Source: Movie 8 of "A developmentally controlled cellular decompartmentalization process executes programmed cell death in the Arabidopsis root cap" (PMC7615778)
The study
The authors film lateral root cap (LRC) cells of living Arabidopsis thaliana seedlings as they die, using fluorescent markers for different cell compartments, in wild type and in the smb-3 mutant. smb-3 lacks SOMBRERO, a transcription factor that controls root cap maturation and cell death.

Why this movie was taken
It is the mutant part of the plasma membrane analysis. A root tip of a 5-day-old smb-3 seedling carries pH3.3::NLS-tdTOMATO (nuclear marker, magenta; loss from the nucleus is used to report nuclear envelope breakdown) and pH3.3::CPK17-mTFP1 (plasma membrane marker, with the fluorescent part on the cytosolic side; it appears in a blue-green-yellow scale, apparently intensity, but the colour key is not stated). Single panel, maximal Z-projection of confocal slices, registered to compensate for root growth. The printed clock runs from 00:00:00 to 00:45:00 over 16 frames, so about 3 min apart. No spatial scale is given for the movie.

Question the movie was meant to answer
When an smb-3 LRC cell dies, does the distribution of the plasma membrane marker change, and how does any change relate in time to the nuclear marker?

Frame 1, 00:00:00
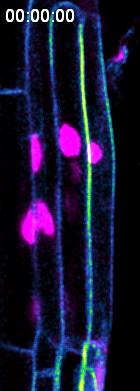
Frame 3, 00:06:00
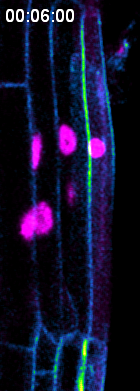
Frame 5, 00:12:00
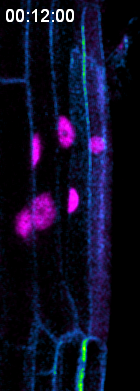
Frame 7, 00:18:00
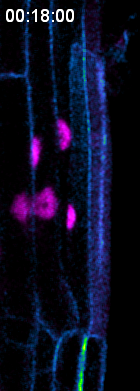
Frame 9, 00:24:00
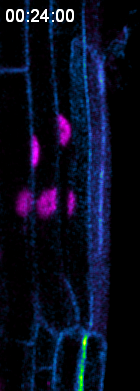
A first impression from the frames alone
The dying cell appears to narrow, mainly between 6 and 9 min, before its nucleus is lost. Seen: by eye, the distance from the shared border to the outer edge is greatest at 0-6 min, clearly smaller by 9 min, and does not recover. The outward bulge beside the nucleus flattens. The nucleus is still bright at 9 min. Established: plant cells hold their shape against the wall by turgor, which needs an intact plasma membrane. Inference: this may mark turgor loss from a permeable plasma membrane, in the interval when the borders lose CPK17. That would give a mechanical time stamp for membrane failure independent of marker release. Loss of the outer CPK17 line and the focus drift could mimic it.

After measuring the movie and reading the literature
Dying cell's sudden "narrowing" is mostly marker loss
In the one dying root cap cell filmed, the sudden narrowing is mostly an illusion made when the marker outlining its outer edge disappears, because a second colour filling the cell hardly moves at that moment; a slow narrowing of a pixel or two remains, and its cause is untested.

A living root cap cell is held out against its wall by turgor, so an early fall in width could mark membrane failure. The decisive test, a wall or membrane stain in this same cell, does not exist, and turgor was not measured. All that follows on this movie concerns one cell.

The fall is in the pixels. Beside and above the nucleus the composite outer edge steps inward by about 2 px of 27 between 6 and 9 min; below it, by about 3 px but already at 3-6 min. In both regions the step coincides with loss of the outer CPK17 line, suggesting that the edge passes from a bright line to a dim fill.

The red NLS-tdTOMATO fill tests this from 6 min on. At 6-9 min its edge moves less than 1 px at 14 of 14 heights, median -0.16. At 6 min, where the upper line is intact, the red edge already lies 1.7 px inside the line edge. Exchanging line for fill thus accounts for most of the upper step and about half of the lower one. Figure 3C, which appears to show the same cell, has no drop at 6-9 min (read by eye). The living cell below does not step.

Some measurements go the other way. By 12 min, before the nuclear marker is gone, the red edge is inward or unchanged at 14 of 14 heights, median about -0.8 px, with the living cell at 0 to -0.2. About 1.5 px of the lower step is unexplained. Figure 3C loses about 5% of width by 6 min with its line present, and 10% by 15 min. A slight, slow narrowing before nuclear loss is therefore possible; whether it reflects turgor, wall relaxation or focus is untested.

Other cells do not show a sudden early event: 0 of 2 informative smb-3 cells. In Movie 6 the gap between PI ridges is nearly flat through NLS loss at most rows, though row 470 widens and the outer wall is inferred. In Movie 7 the cell drifts inward by 3-5 px, then collapses by 8-11 px at 12-15 min in rows 55-180, well after NLS loss at 3-6 min, which shows that the measure detects real collapse. The paper places PI entry after nuclear breakdown in smb-3 (Fig. 3D, n=23). In wild type, Fig. 2B and 2D show the membrane outline persisting after marker release.

The source paper, the nearest known work, already reports staged CPK17 shedding; shrinkage in plant cell death is widely recorded. The turgor time stamp is not supported, and only an unexplained 1-2 px remains.

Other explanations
(1) Sudden turgor loss from a permeable membrane before nuclear loss, about 5%. For: the step precedes NLS loss; living neighbour does not step; small red-edge residue. Against: the red edge is nearly still at 6-9 min; Fig. 3C keeps its bulge; in 1 smb-3 cell of Movie 6 the PI ridge gap is nearly flat through NLS loss (row 310: 18.1-18.6 px in frames 4-10; row 445: 20.8-21.1 px). Against that flatness: some rows vary (row 470 rises 18.2 to 21.8) and row 310 begins at 19.4. The paper puts PI entry after NE breakdown in smb-3 (Fig. 3D, n=23 cells, mean about 14 min).
(2) Slow small real narrowing from about vacuolar collapse, as a minor contribution: about 50%. For: 14 of 14 heights inward or unchanged by 12 min; Fig. 3C loses about 10%. Against: living cell drifts too (about 0.9 px by 27 min), fill dims, another cell layer overlaps in the projection.
(3) Focus or projection drift as main cause: about 10%. For: underlying cell appears from frame 3. Against: living cell does not step.
(4) Registration error: unlikely; inner border moves by 0.6 px or less at frames 3-4.

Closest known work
Nearest: PMC7615778 (source, opened): the same cell type and marker, staged CPK17 loss, lumen filling and late PI entry; width not discussed. PMC10980337 (commentary, opened): order of events; no width. PMC7604285 (opened): review saying shrinkage is recorded in most plant cell deaths. PMC8117276 (opened): heat-killed BY-2 cells, protoplast shrinkage coincides with instant loss of membrane integrity; other cells and stress. PMC3466136 (opened): lace plant, PM collapse about 20 min after tonoplast rupture. Fendrych 2014 was not read. Left as new: nothing firm; only an unexplained 1-2 px residue in one cell.

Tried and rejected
Inner-ridge widths failed when the inner line dimmed; outer edges were used. Half-maximum on blue was rejected: it shows a much larger 6-9 min drop at rows 140-190 (for example 114.4 to 106.8 at row 150), because a bright streak from another layer sets the plateau. Red half-maximum is also noisy: row 150 gives 110.8, 106.6, 105.9, 110.0 in frames 3-6. A red threshold edge (R>5) gives -0.46 px at 6-9 min even in the living cell, so absolute red thresholds drift with brightness. Movie 4 edges go from about 104/132 to 106/128 at shedding, confounded with line loss. Movie 7 (1 cell) is the positive control: rows 55-180 collapse by 8-11 px in one frame, also in red. Movie 6 PI gaps fall at PI entry or later, where PI filling biases ridges; that the outer ridge is this cell's own wall is inferred.

